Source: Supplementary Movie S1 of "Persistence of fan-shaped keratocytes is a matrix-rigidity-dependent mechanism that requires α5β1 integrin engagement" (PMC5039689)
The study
The authors culture epithelial keratocytes, fast-crawling cells from the scales of the Central American cichlid Hypsophrys nicaraguensis, on materials of different stiffness and with different protein coatings, and examine cell shape, migration, cytoskeleton and adhesions.

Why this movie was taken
Most experiments use substrates of one uniform stiffness; here a single untreated cell is filmed live on a fibronectin-coated polyacrylamide hydrogel whose stiffness varies across the field, soft (9 kPa) on the left and stiff (230 kPa) on the right. Single panel, greyscale transmitted light (probably DIC, not stated for this movie); no fluorescent marker is shown. Fluorescent beads were mixed into the stiff gel, but the border is not marked in the frames, and the small dark specks are not identified. The printed clock (h:mm:ss) runs from 0:00:00 to about 0:51:00; playback is 90× real time. The frame interval is not given for this movie. Scale bar 50 µm.

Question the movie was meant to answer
How do the position, shape and speed of a keratocyte behave over time on a substrate with a stiffness gradient?

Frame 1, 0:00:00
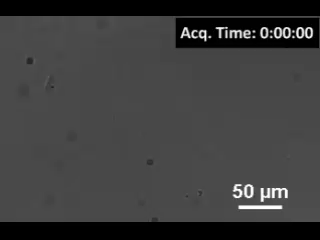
A fish keratocyte crawls by coupling actin growth to adhesion. In keratocytes generally, Arp2/3-branched actin polymerises along the front of a broad, thin lamellipodium, integrin adhesions grip the matrix (here fibronectin) and turn that growth into forward movement, and myosin II contracts the network at the rear and sides, detaching the back and carrying the cell body along. Membrane tension and the balance of protrusion, adhesion and contraction set the familiar fan shape, so shape and speed can report on the mechanics inside. A stiffer gel yields less when adhesions pull, which may strengthen adhesions and widen the spread cell. Because the ligand is fibronectin throughout, this experiment asks mainly whether one cell changes its position, shape or speed as rigidity rises from 9 to 230 kPa.

At the start, the likely keratocyte lies well inside the soft side, where only its dense body is resolved, roughly 10 by 18 µm with a sharp edge along one flank and a denser spot at the other. How far the cell has spread cannot be judged yet: a lamellipodium is thin enough to give almost no contrast, and this first image holds little fine detail. One frame cannot show whether the cell is moving or which edge leads; the round specks elsewhere cannot be assigned to cells.

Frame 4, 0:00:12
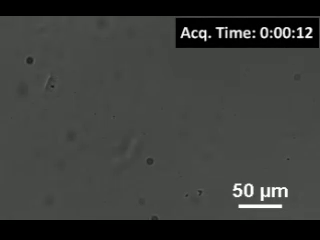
The candidate cell has not measurably advanced, and neither its outline nor its dense spot has shifted relative to the neighbouring round specks. Keratocytes commonly crawl at about 0.1-0.2 µm/s (0.11-0.16 µm/s on ligand-coated glass of different adhesiveness, PMC3086868), so a cruising cell could have covered 1-2 µm in these 12 seconds. That is close to what the frames resolve, so the cell may be crawling slowly or not at all; the interval is too short to choose, and a thin lamellipodium could still be hidden.

A ridged patch about 25-30 µm across now lies near mid-field, beside a round speck. It was absent six seconds ago, when the small specks around it were already sharp. A keratocyte could not arrive or spread to that size in six seconds, and gel relief would not appear suddenly, so this is probably debris drifting through the medium. The slender body on the soft side remains the only candidate cell.

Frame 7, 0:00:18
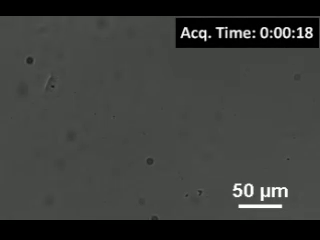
The candidate keratocyte on the soft side shows no resolvable protrusion or rear retraction: its slender outline and dense spot keep their places beside the nearby round speck. That adds little, because even a cell cruising at 0.1-0.3 µm/s would advance only about 0.6-1.8 µm in these six seconds, close to what the frames can resolve. A slow cell, in which little actin growth is being turned into net advance, remains possible.

The ridged mid-field patch has gone after a single time point. An adherent cell 25-30 µm across would not be expected to detach or crawl away without trace in six seconds, and gel relief would persist, so its loss supports material drifting through the medium. The slender body therefore remains the candidate, though nothing yet proves it is alive.

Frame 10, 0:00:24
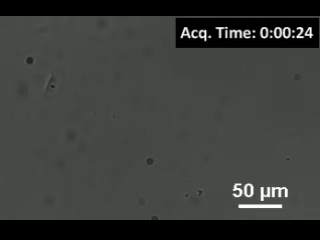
The candidate keratocyte is barely crawling: in the last 12 seconds its body has shifted only about 0.5 µm toward the stiff side, near the limit of what can be measured. A cell cruising at the 0.1-0.3 µm/s common on rigid surfaces would have covered 1.2-3.6 µm, so a steady speed above roughly 0.08 µm/s is unlikely just now.

The slender body is probably not the whole cell. A faint rim now curves around its right rear, the flank away from the clock, which could be the edge of a thin lamella that gave no contrast before. If so, the cell is spread on the soft gel and its actin growth is simply not yet giving much advance, perhaps because the rear is still held. The rim's appearance cannot be read as new growth, since fine detail is still sharpening across the field. No recognisable cell has appeared on the stiff side, so no comparison across stiffness is possible yet.

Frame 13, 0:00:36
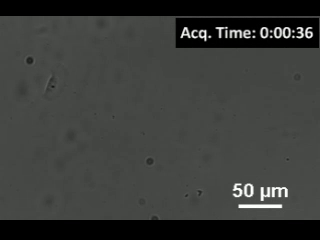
The candidate keratocyte now looks like a spread cell that is creeping slowly. A very faint curved rim shows well ahead of the body, on the side toward the stiff gel, and continues round the right rear. It is probably the edge of a thin lamellipodium, making the slender body the thicker cell body and its sharp flank the rear. Fine detail sharpened across the field at the same time, so the rim was probably revealed rather than newly grown, and an optical halo is not yet excluded.

The body advanced only about 0.6-0.7 µm over the last 24 seconds, roughly 0.03 µm/s, when a cell cruising at 0.1-0.3 µm/s would have covered 2.4-7 µm. The right rear is drawn out into a slanted tail behind the body. A spread but slow cell with a trailing tail would fit a rear still anchored by adhesions; actin growth offset by retrograde flow is another possibility, and nothing here separates them.

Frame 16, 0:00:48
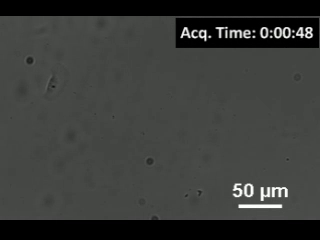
The cell on the soft side is a spread, polarised keratocyte. The faint rim has persisted and become a clearer arc curving around the flank that faces the stiff gel, about 15-20 µm beyond the cell body and roughly 40 µm from end to end. An optical halo would more likely follow the slender body closely, so this broad arc is probably the edge of a thin lamellipodium, with the dense body and its sharp flank at the rear.

The body sits about 0.6 µm closer to the stiff side than 12 seconds ago, while the round specks have held still. That is near the resolution limit, but would fit slow crawling at about 0.05 µm/s, with front actin growth and rear retraction roughly matched. The right rear remains drawn out behind the body, so adhesions there may still be holding the cell back. The arc's clearer appearance cannot be read as new growth, since compression alters such faint detail.

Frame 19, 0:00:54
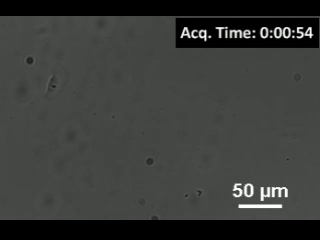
The keratocyte keeps its polarised layout on the soft gel, with the faint lamellipodial arc still facing the stiff side and the dense body and sharp flank behind it. Six seconds brings no clear change of shape. The rear flank and body may lie another 0.5-1 µm toward the stiff side while the neighbouring round specks hold still. That is within measurement error, but it points the same way as the small shift noted before, so slow crawling becomes a little more likely than a stalled cell or debris.

If so, myosin-driven rear retraction is probably keeping pace with actin growth at the front, although the arc is too faint to show that its edge advanced. Nothing yet links the direction to stiffness: the cell is well inside the soft region, and keratocytes generally persist in whichever direction they have polarised. On the stiff side no cell has appeared.

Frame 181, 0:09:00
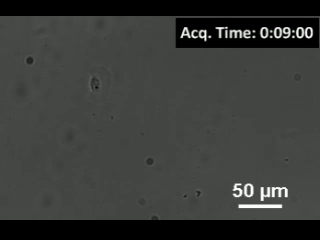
The cell is a live, persistently crawling keratocyte: over eight minutes it has carried its body about 48 µm almost straight toward the stiff side, averaging 0.10 µm/s. It reached that pace only after letting go of its rear. It crept at about 0.05 µm/s until about 1:30; then the drawn-out right rear corner pulled in by about 5 µm relative to the body between roughly 1:36 and 2:12, and the body soon travelled at about 0.1 µm/s. Adhesions there probably gave way under myosin-driven contraction.

Since then the cell has waddled. Its body axis rocks about 15° either way roughly every three minutes, the two rear corners tend to be pulled in by turns, and the path sways by 1-2 µm each side. Oscillating retraction of the trailing edge is known in keratocytes (PMC3086868). The thin lamellipodium still leads, its rim about 15-20 µm ahead of the body, so front growth and rear retraction stay balanced over a full cycle.

The small dark specks shifted together by only about 1 µm, too little to explain the travel. The cell still appears to be on the soft side, so 9 kPa gel evidently supports traction. One straight path does not show stiffness sensing.

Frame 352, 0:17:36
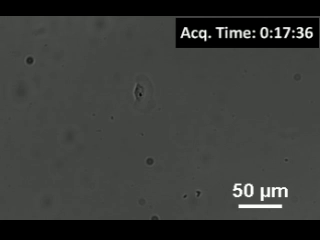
The keratocyte keeps crawling at about 0.10 µm/s, carrying its body another 50 µm in 8.6 minutes toward the stiff side with a drift of roughly 10° from a straight line. Equal averages over two long intervals suggest that actin assembly, adhesion turnover and rear retraction remain balanced, while the small dark specks stay put.

The balance holds only on average, because the cell still advances by alternating its two flanks. The body rocks about 15° either way about every three minutes, and one rear corner comes forward as the other falls behind. In the latest swing, over about 40 seconds, the right rear corner moved about 5 µm forward relative to the body while the left lagged by about 3 µm more. Each release is probably adhesion failure under myosin-driven contraction. Between swings the lamellipodium recovers an even crescent about 43 µm across, with the body pressed against the rear, as in the classic keratocyte fan.

The cell is nearing mid-field, but with the border unmarked I cannot say whether its front has reached stiffer gel. Neither speed nor width shows a clear response to rigidity yet, and intrinsic persistence still explains the heading.

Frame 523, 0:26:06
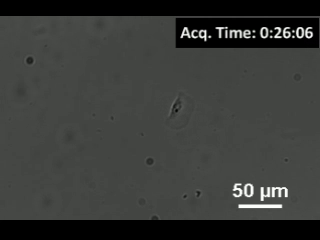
The keratocyte keeps crawling but is gradually turning. Its body moved about 46 µm in 8.5 minutes, roughly 0.09 µm/s, close to its earlier speed, while its mean heading now slants about 22-25° away from straight toward the stiff side, to the cell's right. The rocking of the body continued until about 0:23 and then settled into a tilt that follows the new heading, so the body's long axis lies nearly across the path with the lamellipodium leading. In keratocytes generally, turning accompanies left-right differences in protrusion, adhesion and contraction, so one flank probably advanced or let go faster than the other.

The cell is also spreading. The body has become longer and more slender along the rear margin, and the spread area has risen from about 780-800 µm² in the first ten minutes to about 880 µm². The span across the fan is still 42-45 µm and the rim lies about 22 µm ahead of the body's centre, little changed. A larger area could mean firmer adhesion or a flatter body.

The cell passed mid-field at about 0:23, possibly onto stiffer gel, but neither the turn nor the spreading can be tied to an unmarked border.

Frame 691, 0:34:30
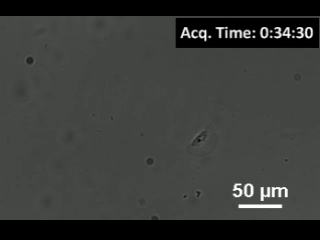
The keratocyte keeps turning without stalling. Its body moved about 43 µm in 8.4 minutes, roughly 0.085 µm/s, but the mean heading now slants about 50° from the direct line toward the stiff side, twice the slant of the previous interval. The body's long axis has rotated with the path by about 20° and still lies nearly across it, with the lamellipodium leading. The whole motile apparatus has therefore turned together, probably through a left-right bias in protrusion, adhesion or rear contraction.

The body remains longer and more slender than in the first ten minutes, and the spread area stays near 890 µm² with a fan about 45 µm wide. The rocking of the body is now weaker, about 8° rather than 10-14°. The larger, steadier shape has thus lasted through the turn, which would suit stronger or more even grip, although the movie reports neither adhesion nor contraction.

The cell is still gaining ground toward the stiff side but now travels more sideways than inward. A stiffness border could deflect it, but spontaneous turning fits equally well. The speed dipped to about 0.07 µm/s for a couple of minutes around 0:28-0:30, then recovered without a pause.

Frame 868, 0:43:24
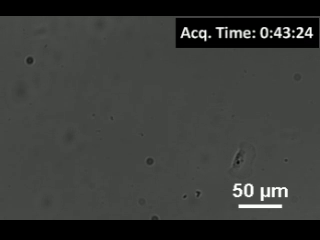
The keratocyte has steered back toward the stiff side while keeping its pace. Its body moved about 50 µm in 8.9 minutes, roughly 0.095 µm/s, with the mean heading now slanting about 28° instead of 50° from the direct line. The body's axis has turned back by about 20° with the path, and the lamellipodium still leads. The left-right bias behind the turn has therefore weakened or reversed, which fits spontaneous steering better than steady deflection, and the dip in speed was not a trend.

In the last half minute the drawn-out right rear corner shortened by about 5 µm while the body advanced only 2-3 µm. Adhesions there probably released under myosin-driven contraction, a snap seen repeatedly before, which would help to swing the rear round. The two rear corners no longer alternate clearly, and the body rocks less than it did on the soft side.

The cell is now some 90 µm past mid-field, probably on stiff gel, at an unchanged speed. Its spread area holds near 880 µm² and its body remains slender, so the modest enlargement that built up on the way to mid-field has persisted without growing further.

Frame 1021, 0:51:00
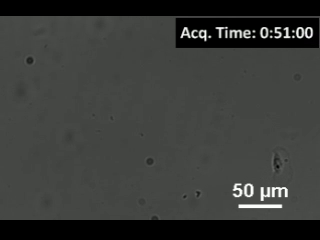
The keratocyte has straightened its course and crawls almost directly toward the stiff side. Its body advanced about 44 µm in 7.6 minutes, roughly 0.10 µm/s, with the mean heading slanting only 5-8° from the direct line. In the last minute and a half the right rear corner, which had trailed about 7 µm behind the body, was pulled forward past the body's centre, and the body swung by nearly 20° to lie almost upright across the path. This release, probably adhesion failure under contraction, completes the correction of the earlier turn.

The lamellipodium has spread past a small dark speck that lay ahead of the cell. The speck has not visibly moved, so it is probably in or firmly attached to the gel rather than loose on top. It could be one of the stiff-gel beads, but this is unproven.

Along the whole path of roughly 290 µm, the cell averaged about 0.095 µm/s with no lasting change in speed. Its shape did change modestly: it ends about a tenth larger in area than it began, with a longer, more slender body. Its protrusion-contraction balance therefore tolerated the journey; one cell cannot establish stiffness guidance.

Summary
A keratocyte crawls by assembling actin along a thin, adherent lamellipodium while, as known from other work, myosin contraction and adhesion release bring up its rear. At 0:00:00 only the dense body was resolved; by 0:00:36-0:00:54 a faint arc showed a lamellipodium facing the stiff side. The cell crept at about 0.05 µm/s until its drawn-out right rear corner pulled in at about 1:36-2:12, then crawled 44-50 µm in each 8-9 minutes. It travelled almost straight until about 0:17:36, rocking from side to side about every three minutes. It turned by 0:26:06 and further by 0:34:30 (mean slant about 50°), steered back by 0:43:24, and headed nearly directly toward the stiff side by 0:51:00. Front, body and rear turned together. The path was about 290 µm at roughly 0.095 µm/s, with a net displacement near 270 µm. The fan stayed 40-47 µm wide, but the spread area rose by about a tenth, from about 790 to 880 µm², and the body became longer and more slender.

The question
The movie answers this partly. Position is clear: the cell moved from well inside the soft side (0:00:54), past mid-field (about 0:23), to deep in the opposite half (0:51:00), with only a temporary turn. The authors' caption says this cell crosses the border between soft and stiff gel, but the frames do not mark it. After the slow start, interval speeds ranged from 0.085 to 0.10 µm/s and ended where they began, so speed showed no lasting response. Shape changed modestly: the area rose gradually between about 0:09 and 0:27 and then held, the body elongated over the same period and stayed slender, and the rocking roughly halved. Greater spreading is what stiffer, better-gripped gel might produce, but the rise began well before mid-field and local stiffness is unmarked, so time in culture or a slow spontaneous change fits too. One cell already heading this way, without a reverse or uniform-gel control, cannot separate stiffness guidance from persistence.

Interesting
The cell waddled. Its body rocked 15° or so either way about every three minutes while its two rear corners tended to retract by turns, mostly in the first 24 minutes. Oscillating trailing-edge retraction is known in keratocytes (PMC3086868). I am fairly sure of the rocking, less sure of its later weakening and unsure of the mechanism; adhesions may build up and fail alternately on the two sides. Adhesion imaging with traction microscopy, and mild myosin inhibition, would test it.

The spread area and body length rose together and then levelled off near mid-field. Keratocytes crossing from weakly to moderately adhesive surfaces enlarge immediately (PMC3086868); this cell changed slowly. I am moderately sure of the change, since the outline is faint, and unsure of its cause. Many cells tracked in both directions across a marked border would test it.

The dense spot lay on the cell's right, 1-5 µm from the body's midline and slightly forward, throughout the movie, even during the turn. This looks like a lasting internal asymmetry. Keratocyte stress fibres are reported to roll like a wheel (PMC6050267); a spot carried round by such rolling should pass to the rear, and this one did not, though a spot near the axis could stay put. Labelling the nucleus and organelles at higher magnification would decide.

